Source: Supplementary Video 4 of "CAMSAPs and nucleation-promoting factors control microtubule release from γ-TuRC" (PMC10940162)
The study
The authors rebuild microtubule nucleation outside cells from purified proteins. They ask how the γ-tubulin ring complex, which nucleates microtubules and can cap their minus ends, and CAMSAP proteins, which recognise minus ends, affect each other.

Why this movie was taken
It is one example from the assays with CAMSAP3 and no other added regulator. There are no cells. γ-tubulin-containing complexes, purified from human HEK293T cells through GCP3-GFP (yellow), are fixed to a coverslip by an anti-GFP nanobody. The solution contains 25 µM porcine tubulin, about 2% of it rhodamine-labelled (cyan), 80 mM KCl and 5 nM mouse CAMSAP3 labelled with Alexa Fluor 647 (magenta). TIRF microscopy at 30 °C shows mainly what is close to the glass. Single merged panel; a white arrow marks one yellow spot. One frame every 3 s, 201 frames, 10 min; clock printed in min:s. Scale bar 2 µm.

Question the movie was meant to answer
What do tubulin and CAMSAP3 do at a surface-bound γ-tubulin complex over 10 min, and how does the position of any microtubule relate to that complex over time?

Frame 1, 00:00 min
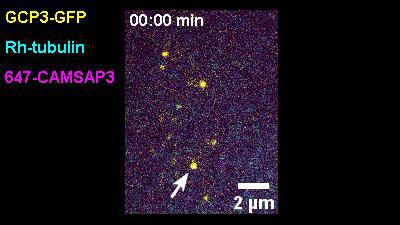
The γ-tubulin complexes are anchored but idle: GCP3-GFP marks several separate spots on the glass, including the arrowed one, and none carries a resolvable microtubule or CAMSAP3 accumulation. Tubulin and CAMSAP3 give only a grainy, diffuse background, as expected for soluble dimers and unbound protein, though a very short seed would be missed in this noise. The spots differ in brightness, probably because they hold different numbers of GCP3-GFP copies, from partial assemblies to full rings or clusters, so a spot need not be a nucleation-competent ring.

From other work, the γ-tubulin ring complex arranges γ-tubulins in a helical ring that templates αβ-tubulin assembly. Starting a microtubule is the slow step, because the first small oligomers are unstable and the isolated ring is more open than the 13-protofilament lattice. Once nucleated, the plus end grows away while the ring holds and caps the minus end. CAMSAPs bind minus ends through their CKK domain, and CAMSAP2 and CAMSAP3 stay on lattice newly added there. A fully capped end should therefore offer them little access.

The experiment sets these activities against each other. A minus end staying on the spot would indicate persistent anchoring; CAMSAP3 building up beside the spot, or a microtubule moving off while the GFP stays, would suggest the cap is incomplete or lost.

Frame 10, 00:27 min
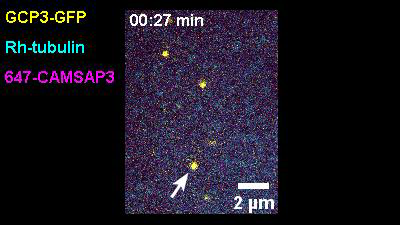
The arrowed γ-tubulin complex is still waiting to nucleate: over these 27 s no tubulin filament has grown from it or from its neighbours, and CAMSAP3 remains unconcentrated. A brief tubulin haze near the arrowed complex at about 00:24 does not persist, so it is more likely out-of-focus or passing material than a nucleus. This lag fits the slow step described earlier, with tubulin dimers probably binding the ring and falling off before enough lateral contacts form, though the movie cannot resolve such attempts. CAMSAP3's absence from the GCP3-GFP spots suggests that, at 5 nM, it does not bind a bare complex stably enough to be seen and probably needs microtubule lattice.

The three brightest complexes hold their positions, so the nanobody anchor is firm. Several fainter GCP3-GFP spots flicker or fade, including the one beside the uppermost bright complex, probably because few GFP copies bleach or blink, although detachment is possible.

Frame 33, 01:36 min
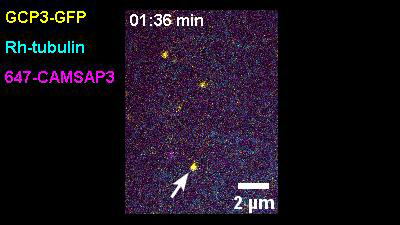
The arrowed γ-tubulin complex still has not nucleated a resolvable microtubule after 96 s, and neither have its neighbours. Its GCP3-GFP dims at 00:51 but recovers in place, so the complex was not lost. With 25 µM tubulin available, the delay probably reflects the difficulty of stabilising the first tubulin assembly on the ring, although these frames cannot exclude an inactive complex.

CAMSAP3 forms a weak local accumulation about 1.6 µm from the arrowed complex, present in one place from about 01:15 to 01:36. It has no clear GCP3-GFP or tubulin partner, so it is probably a few molecules or a small aggregate stuck to the glass; a tubulin seed too short to resolve is less likely but possible. It is not evidence that CAMSAP3 has bound the arrowed complex.

Weak GCP3-GFP spots turn over. The one first seen beside the uppermost complex has not returned since 00:15; from about 01:00 another occupies a different place there, so a new complex probably landed. A third, about 1.9 µm from the arrowed complex, vanishes abruptly at 01:15 and stays absent, which fits detachment or bleaching of very few GFP copies better than blinking.

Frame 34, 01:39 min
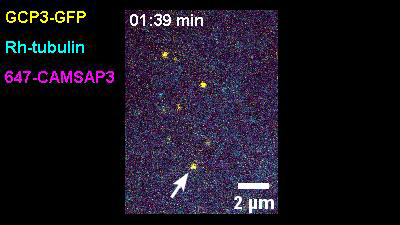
The arrowed γ-tubulin complex remains anchored without a resolvable microtubule, so nucleation has still not visibly begun at 99 s. What changes is CAMSAP3: its weak accumulation about 1.5 µm away, seen at 01:24 and 01:36, is no longer detectable 3 s later. This makes the firmly stuck aggregate suggested earlier less likely. A few molecules probably rested on the glass and then left, although Alexa 647 blinking or bleaching could look the same. No tubulin filament is left at that site, so nothing here shows CAMSAP3 stabilising a seed.

Several faint spots, some with mixed GCP3-GFP and tubulin signal, stand out between the bright complexes, but a single noisy frame cannot separate newly landed partial complexes from flicker. The slightly stronger diffuse tubulin signal has no filament shape, so it probably reflects unpolymerised tubulin or a change in focus or background rather than assembly.

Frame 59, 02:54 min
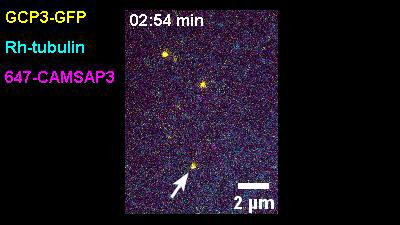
The arrowed γ-tubulin complex is still anchored and shows no resolvable microtubule at 174 s, and the other two bright complexes are also bare. All three keep their positions, so the missing growth is not explained by loss of the complexes. The wait is still compatible with a slow, chance-driven nucleation step: if each attempt has a small, constant probability of success, long silent periods are expected even from competent rings. Inactive or incomplete rings would look the same.

Tubulin specks touch the glass away from the complexes, most clearly at 02:42, and do not last or lengthen, so they are probably small aggregates or oligomers. One faint speck among the weak GCP3-GFP spots has instead stayed in place since the start without growing, as a stuck aggregate would. CAMSAP3 shows a distinct speck at 02:54, nearly 2 µm from the arrowed complex, but it has no filament beside it, so it is not evidence of minus-end binding. The weaker GCP3-GFP spots keep flickering and some have dimmed, probably through blinking or bleaching of few GFP copies.

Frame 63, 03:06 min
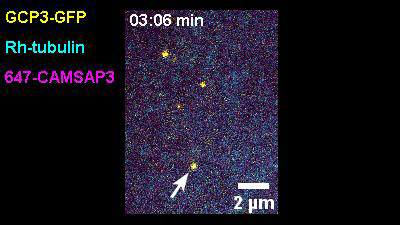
The arrowed γ-tubulin complex has still not visibly nucleated at 186 s. It stays anchored and its GCP3-GFP is, if anything, slightly brighter, but no tubulin filament or CAMSAP3 accumulation joins it, and the other two bright complexes are bare as well. The CAMSAP3 speck seen near it at 02:54 is gone 3 s later, which fits a brief contact with the glass, not a held minus end.

A weak GCP3-GFP spot between the bright complexes becomes clearer again at its earlier position by 03:06. That return in place favours blinking of a few GFP copies on an anchored, perhaps partial, complex over loss and replacement.

The diffuse tubulin signal rises unevenly across the field without forming a line. It probably comes from free tubulin or a focus change; microtubules drifting above the thin illuminated layer could also contribute, but none can be identified here.

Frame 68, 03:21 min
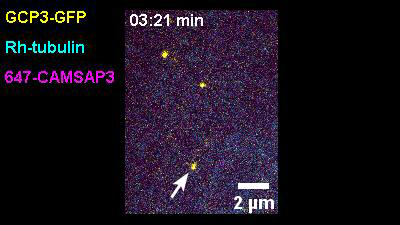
The arrowed γ-tubulin complex is still idle at 201 s: it carries no resolvable tubulin filament and no CAMSAP3 accumulation, and the other two bright complexes are equally bare. Its GCP3-GFP weakens at 03:15 and recovers in place by 03:18, so the anchored complex was not exchanged or lost; a few GFP copies probably blinked, or focus shifted slightly. A faint tubulin haze beside it at 03:09 is gone 3 s later, too brief to count as a growing nucleus.

The weak GCP3-GFP spot between the bright complexes fades, returns in place and is barely detectable by 03:21, again fitting blinking of few copies, though bleaching or loss cannot yet be excluded.

The diffuse tubulin signal falls over much of the field within seconds, remaining higher to one side of the arrowed complex. No filaments formed to consume the dimers, so the earlier rise was probably a background or focus fluctuation rather than a step toward assembly.

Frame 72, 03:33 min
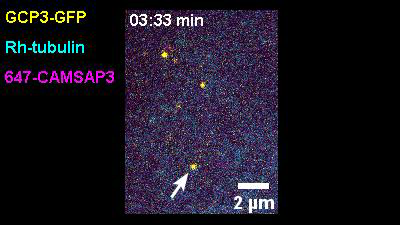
The arrowed γ-tubulin complex has still not visibly nucleated at 213 s: its GCP3-GFP stays in place, with no resolvable tubulin filament or CAMSAP3 accumulation on it, and the other two bright complexes are equally bare. Another 12 s of silence adds little on its own, and it still cannot separate competent rings waiting on a rare nucleation event from inactive ones.

The weak GCP3-GFP spot between the bright complexes, barely detectable at 03:21, reappears in place by 03:24, dims around 03:30 and is clear again at 03:33. Permanent bleaching or loss, left open earlier, is therefore unlikely; a few blinking GFP copies on an anchored, perhaps partial, complex fit better.

A faint tubulin patch near that weak spot at 03:33 has no filament shape and is no stronger than earlier passing hazes, so it is probably unpolymerised tubulin near the glass. CAMSAP3 remains mostly diffuse, as expected if no lasting minus end is available near the surface. A faint stationary CAMSAP3 speck about 1.8 µm from the arrowed complex has been there since early in the movie without a filament, so it is probably stuck to the glass.

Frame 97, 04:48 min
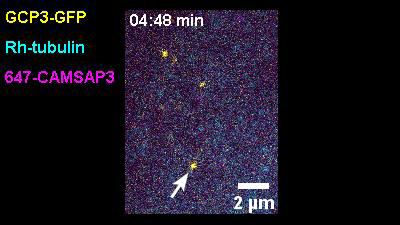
The arrowed γ-tubulin complex is still waiting at 288 s, nearly half the movie, with no resolvable tubulin filament or CAMSAP3 accumulation on it or on the other two bright complexes. Its GCP3-GFP weakens at 03:57 and is strong again in place by 04:12. The middle bright complex nearly disappears at 04:36 and returns, dimmer, by 04:48. Both anchors therefore hold, with blinking or a brief focus change more likely than exchange.

About 4 µm to the side, a weak GCP3-GFP spot and a tubulin speck about 0.4 µm from it appear nearly together at 03:57–04:03 and then recur in place. A partial complex carrying a little tubulin, or an aggregate holding both, probably landed there; the speck does not lengthen and gathers no CAMSAP3.

At 04:15 the strongest tubulin signal so far appears about 1 µm from that pair, an elongated patch roughly 0.8 µm long that is gone 3 s later. It was probably a short microtubule or aggregate passing through the illuminated layer. A compact tubulin speck near the weak central GCP3-GFP spot at 04:24 is equally brief.

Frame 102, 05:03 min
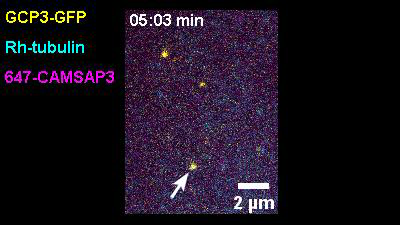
The arrowed γ-tubulin complex may be starting to hold tubulin. After its GCP3-GFP dips at 04:51 and recovers in place, rhodamine-tubulin signal overlaps it at 04:57 and, more weakly, at 05:00 and 05:03. Earlier hazes lay beside the complex and vanished within a frame; this one sits on it for about 6 s. It could be a very short tubulin assembly on the ring, or a stub pointing up from the glass, but no filament extends, so nucleation is not established. Chance overlap with the noisy background also remains possible. CAMSAP3 shows no separate accumulation there, which a still-capped minus end or too little lattice would both explain.

About 4 µm to the side, the weak GCP3-GFP spot that arrived near 04:00 with its tubulin speck brightens at 04:57 and 05:00 and dims at 05:03. It keeps its place, so a few GFP copies on a stuck, perhaps partial, complex are probably blinking. The other two bright complexes remain bare.

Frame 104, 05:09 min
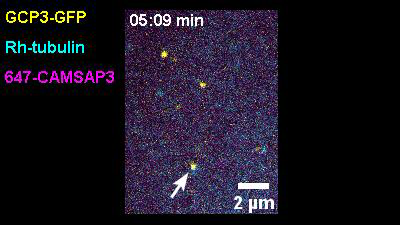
The arrowed γ-tubulin complex gains and loses visible tubulin, so nucleation is still unproven. The rhodamine signal on it since 04:57 is no longer detectable at 05:06, and a faint tubulin smear reappears at 05:09, leaning about 0.4 µm to one side of the GCP3-GFP. Tubulin may have bound and come off the ring. Equally, a short filament held at its base may be swinging in and out of the thin illuminated layer, which would make it disappear without disassembling. No distinct CAMSAP3 accumulation joins it, though a few molecules would be hidden under the merged signals.

About 4 µm to the side, tubulin sharpens into a compact speck by 05:09, roughly 0.4 µm from the weak GCP3-GFP spot, which remains visible. The speck could be a short microtubule at a partial complex or an aggregate beside it; one brighter frame cannot decide. The other two bright complexes remain bare.

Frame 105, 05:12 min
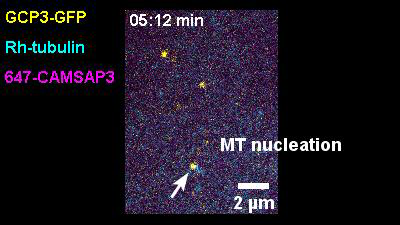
The arrowed γ-tubulin complex now appears to have nucleated a microtubule, after more than five minutes of waiting. Rhodamine-tubulin extends as a faint stub reaching about 0.7 µm from the anchored GCP3-GFP, and the authors label nucleation at this frame. This supports reading the tubulin seen there intermittently since 04:57 as an early assembly. In other work, plus ends nucleated by γ-tubulin rings grew about 1.6 µm/min in 12.5 µM tubulin [PMC7280788]. Even at a few µm/min in the higher tubulin used here, growth would add only 0.1–0.2 µm per frame, so the stub probably lengthened over the preceding seconds or swung down into the illuminated layer; it did not arise in 3 s.

The stub still meets the complex, as expected if the ring holds the minus end while the plus end grows outward, though polarity cannot be read at this length. CAMSAP3 shows no distinct accumulation at their junction, consistent with a capped end but too early to prove it.

The other two bright complexes remain bare, so firing is asynchronous. The side speck's site is now covered by the label and cannot be followed.

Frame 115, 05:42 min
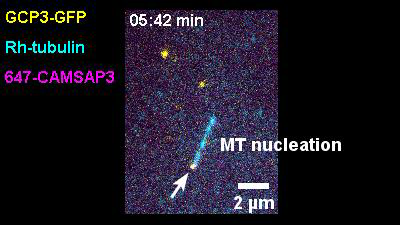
The arrowed γ-tubulin complex now holds a clear microtubule by one end and lets it pivot. The filament lies about 1 µm long to one side at 05:15 and nearly vanishes at 05:18 while tubulin brightens on the GCP3-GFP, probably because it points up from the glass. It lies down again some 60° from its earlier direction at 05:21, then reaches about 1.9 µm at 05:27 and 3.6 µm at 05:42. It always starts at the fixed complex, so the free end is probably the growing plus end, while the ring holds the minus end.

The apparent rate, about 7 µm/min, is high for plus-end growth, so part of it is probably the pivoting filament settling into the illuminated layer. Nucleation may have preceded the label, perhaps by a minute or more.

CAMSAP3 now joins the attached end: from 05:36 the base gains a signal that GFP and tubulin overlap alone would not give, and it persists to 05:42. No tubulin extends behind the complex and no gap opens, so CAMSAP3 sits at a minus end that is still anchored. The other two bright complexes stay bare.

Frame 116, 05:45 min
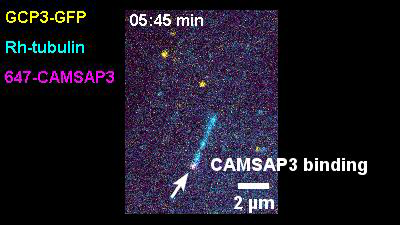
CAMSAP3 stays on the minus end while the γ-tubulin complex still anchors it. The authors label binding at this frame, but the compact signal has been at the microtubule's base since 05:36, so ring and CAMSAP3 have shared this end for about 9 s. The signal sits at the base and not along the lattice or at the far end, which matches minus-end recognition and supports the polarity inferred earlier.

CAMSAP3 never accumulated visibly on the bare complex, so it probably needs microtubule lattice. Its presence suggests that the ring leaves part of the minus end exposed, perhaps because it does not match all 13 protofilaments. No gap separates complex and filament, so binding has not yet meant release. GCP3-GFP looks weaker under the overlap, but masking or blinking could explain that.

The filament is now about 3.7 µm long, barely longer than before.

The side site, uncovered again, still pairs a weak GCP3-GFP spot with a tubulin speck about 0.4 µm away, but no filament has grown there.

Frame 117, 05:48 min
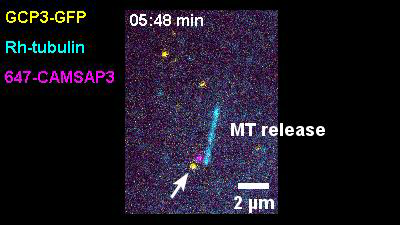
The γ-tubulin complex has released its microtubule, about 12 s after CAMSAP3 first showed at its base and 3 s after the labelled binding. GCP3-GFP stays on the glass while the filament's near end now lies about 0.8 µm away. The filament keeps its length (about 3.7–3.8 µm), its far end shifts by roughly 0.5 µm and its axis rotates by some 10°. It therefore moved as a whole, which rules out minus-end shrinkage as the source of the gap and places the break at the ring–lattice junction.

CAMSAP3 leaves the complex too, appearing between it and the filament's near end, and its signal roughly doubles, as if the ring had limited its access. It probably rides on the freed minus end, displaced because the channels were exposed one after another while the filament moved; detachment from the lattice is possible.

The order suggests that CAMSAP3 wedges into or weakens the ring's contacts. In a CAMSAP-free assay, about 88% of nucleated microtubules stayed on their ring for the whole observation, 7–30 min [PMC9930161], so so early a release is unusual, though one event cannot exclude coincidence. The ring stayed behind, bare and perhaps reusable.

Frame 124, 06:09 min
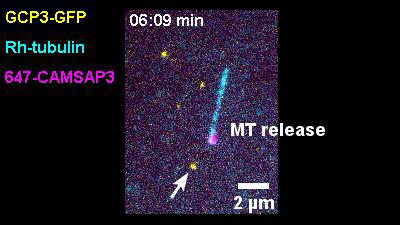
CAMSAP3 now holds the freed minus end while the γ-tubulin complex stays behind on the glass. From 05:51 onward its signal sits on the near end of the filament and travels with it, which settles the offset at 05:48 as probable motion between channel exposures and argues against the detachment I left open. The signal is by then at least two to three times what it was on the anchored end, so freeing the end probably opened more CAMSAP3 sites.

The minus end lies about 0.6–0.7 µm from the complex until 05:54, is nearly 1.8 µm away at 05:57, then fluctuates between about 2.0 and 2.4 µm. The filament moves forward and back, as expected of a loose polymer diffusing near the surface without a motor.

The microtubule also lengthens, from about 4.0 to 4.8 µm between 05:51 and 06:09. That is nearly 3 µm/min, probably plus-end growth, so release has not visibly destabilised it. CAMSAP3 remains a compact cap, about 0.5–0.6 µm across, so any minus-end growth is still slight.

The anchored GCP3-GFP flickers but persists, and no new microtubule has grown from it.

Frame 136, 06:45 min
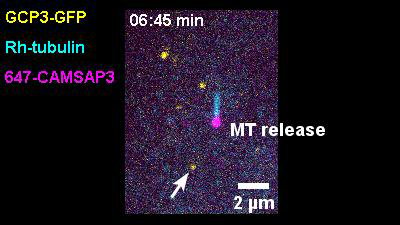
The freed microtubule first keeps growing, then shrinks rapidly from its far end, probably through plus-end catastrophe. It lengthens from about 4.8 µm at 06:09 to nearly 6 µm at 06:36–06:39, or roughly 2.3 µm/min. At 06:42 it is about 3.2 µm long, and by 06:45 only some 1.5–1.9 µm remains.

Losing more than 2 µm in the first 3 s and over 1 µm in the next, near 40 µm/min overall, is what a lattice does when it peels apart after losing its GTP-tubulin cap; unprotected GDP lattice shrank at about 49 µm/min elsewhere [PMC9998277]. The intermediate length argues against a single break, though tilting out of the illuminated layer could contribute.

CAMSAP3 stays on the near end, so the tubulin was lost from the other end. Its patch lengthens along the microtubule, from about 0.5 µm after release to 0.7–0.8 µm, and its signal grows by some 40%, while its width changes little. That fits slow minus-end growth with CAMSAP3 kept on the new lattice.

The minus end wanders 1.8–2.6 µm from the arrowed complex, then reaches about 3.1 µm. GCP3-GFP stays anchored without renewed nucleation. From about 06:21 a faint stationary CAMSAP3 speck, without a filament, sits about 2.7 µm from the complex.

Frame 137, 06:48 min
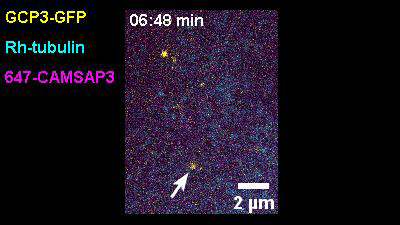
The freed microtubule and its CAMSAP3 cap have both left the illuminated layer within 3 s, ending the visible life of this filament about a minute after release. At 06:45 about 1.9 µm of tubulin was still attached to a bright CAMSAP3 spot; by 06:48 neither is detectable anywhere in the field. Continued shrinkage at the roughly 40 µm/min estimated earlier would remove about 2 µm in this time, so plus-end collapse could have consumed nearly all the remaining lattice.

CAMSAP3 probably either dispersed when its lattice was lost or diffused away on a short, protected stub. In other work, CAMSAP-decorated lattice resists depolymerisation, which makes the stub plausible. The whole remnant could also have drifted off the glass intact, since nothing anchored it. Simultaneous loss in both channels makes bleaching unlikely.

The arrowed GCP3-GFP remains anchored without a new filament, confirming that the nucleator outlasts its product at this site. The middle complex is dimmer, within its earlier flicker.

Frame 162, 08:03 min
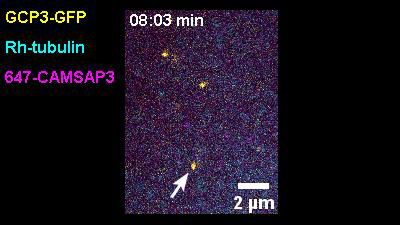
The arrowed γ-tubulin complex has returned to its bare, waiting state: 75 s after its microtubule vanished it is still anchored, with no new filament and no CAMSAP3 left on it. Its GCP3-GFP nearly disappears at 07:00 but is back in place by 07:12 and stays clear, so the ring was not lost with its product. The first microtubule took about five minutes to appear, so this silence cannot show whether release left the ring competent or damaged it. The lack of residual CAMSAP3 fits a protein held by the exposed minus end, not by the ring.

No CAMSAP3-capped remnant comes back to the glass, so a surviving stub must have diffused away, if one existed. The CAMSAP3 speck about 2.7 µm from the complex is not that remnant: it was already there from about 06:21, while the capped filament was still visible elsewhere.

The middle complex brightens again and the uppermost one dims and recovers, supporting blinking or focus changes over loss. The side site still pairs weak GCP3-GFP with a tubulin speck at 07:12 and 07:24, without elongation, which makes a stuck aggregate more likely than a growing microtubule.

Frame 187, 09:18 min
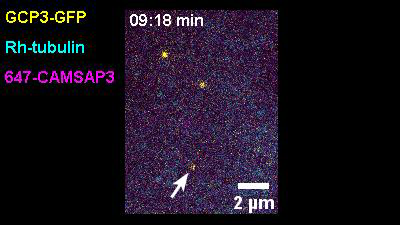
The arrowed γ-tubulin complex is still bare and has not visibly nucleated again, three and a half minutes after releasing its microtubule. Its GCP3-GFP stays in place, clear at 08:54 and 09:06 but weak at 09:18, a dip no larger than earlier ones that recovered. This silence is still shorter than its first wait of about five minutes, so it cannot tell a competent ring awaiting another rare success from one damaged by release.

CAMSAP3 does not return to the complex. The speck about 2.7 µm away stays at one position through most of these frames, without a GCP3-GFP or tubulin partner. That steadiness makes it a real, immobile deposit, probably a few molecules stuck to the glass, and not a mobile minus end.

The other two bright complexes remain bare, and the uppermost dims at 08:42 and recovers. The weak GCP3-GFP spot beside the uppermost disappears around 08:30 and has not come back, so bleaching or detachment fits it better than blinking. The side site again shows mixed GCP3-GFP and tubulin at 08:15 and 08:42 without elongating, still favouring a stuck aggregate.

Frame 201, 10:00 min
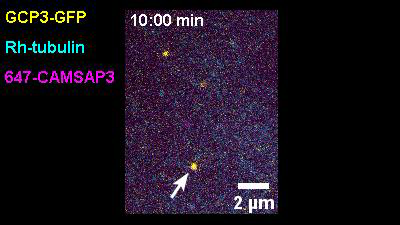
The arrowed γ-tubulin complex ends the movie anchored but bare, with no second microtubule in the 4 min 12 s since release. Its GCP3-GFP recovers from the 09:18 dip by 09:24, looks diffuse at 09:33 and is bright again in place at 10:00, so release did not remove the complex from the glass. The silence remains shorter than the first wait. In another recording from the same study, a complex that had released one microtubule carried a new one some nine minutes later, so release need not disable a ring; whether this one can fire again stays unknown.

CAMSAP3 does not return to the complex. The stationary speck about 2.7 µm away persists without a filament, supporting a few molecules stuck to the glass. The middle complex fades out around 09:45–09:54 and is weakly back by 10:00, fitting its earlier flicker.

Over 10 min, only one of the three bright complexes visibly nucleated. CAMSAP3 appeared at its minus end about 12 s before the microtubule left, then travelled with it while the γ-tubulin complex stayed behind. This single sequence fits CAMSAP3 promoting release, but proving cause needs many events and a comparison without CAMSAP3.

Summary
Surface-bound γ-tubulin complexes act as rare, slow nucleators, and CAMSAP3 recognises the minus end of what they make. For about five minutes the complexes stayed bare, probably because the first tubulin assembly on the ring is unstable. Tubulin came and went on the arrowed complex from 04:57, and the authors label nucleation at 05:12. The young filament pivoted on the GCP3-GFP spot, lying to one side at 05:15 and elsewhere from 05:21, and was about 3.6 µm long by 05:42. CAMSAP3 was at its anchored end from 05:36, before the 05:45 label, and at 05:48 the microtubule had moved away while the complex stayed on the glass. CAMSAP3 signal then rose two- to threefold on the freed minus end. The other end probably kept growing at 2–3 µm/min, to nearly 6 µm by 06:36–06:39. It then shrank to about 3.2 µm at 06:42 and less than 2 µm at 06:45, probably through plus-end catastrophe, and filament and CAMSAP3 cap were both undetectable at 06:48. The arrowed complex remained anchored and bare until 10:00.

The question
The movie answers the positional part clearly for one microtubule. One end stays on the complex from 05:21 to 05:45, then separates by about 0.8 µm at 05:48 and by about 2 µm or more for most of the time from 06:00, while GCP3-GFP stays in place. CAMSAP3 is not visibly enriched on the bare complex. It shares the attached end with the ring for about 9–12 s and stays on the freed end from 05:51 to 06:45.

The causal part is answered only partly. Binding before release fits CAMSAP3 weakening the ring–lattice contact. Without CAMSAPs, about 88% of nucleated microtubules in other work stayed on their ring for the whole observation, 7–30 min [PMC9930161], which makes coincidence less likely. Yet a companion movie from this study shows CAMSAP3 at an anchored end for some eight minutes without release, so binding does not always suffice. One event sampled every 3 s cannot settle the cause.

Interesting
CAMSAP3 appears at the minus end while the complex still holds it, and its signal rises once the end is free. The ring may therefore leave a few protofilaments exposed and hide the rest, or may already be loosening. I am fairly sure of the order, which holds over four frames, but overlapping signals and sequential channels limit it. Faster simultaneous imaging, with CKK mutants that cannot bind minus ends, would test this.

The CAMSAP3 patch lengthens along the microtubule from about 0.5 to 0.7–0.8 µm in under a minute. That suggests slow minus-end growth with CAMSAP3 kept on the new lattice; in a longer companion recording the decorated stretch grows at about 0.2 µm/min. My confidence is moderate, because the signal is saturated and near the resolution limit. Fiducial marks on the lattice and a CAMSAP3 dose series would separate the two ends' growth.

Only one of three bright complexes visibly nucleates, and it does not fire again in 4 min 12 s. The others may be incomplete. Release need not inactivate a ring, since another recording from this study shows a second microtubule from the same complex after about nine minutes, so the silence here is probably just a short wait, though damage is possible. Counting GFP copies and comparing first and second waiting times over many complexes and longer movies would test both ideas.

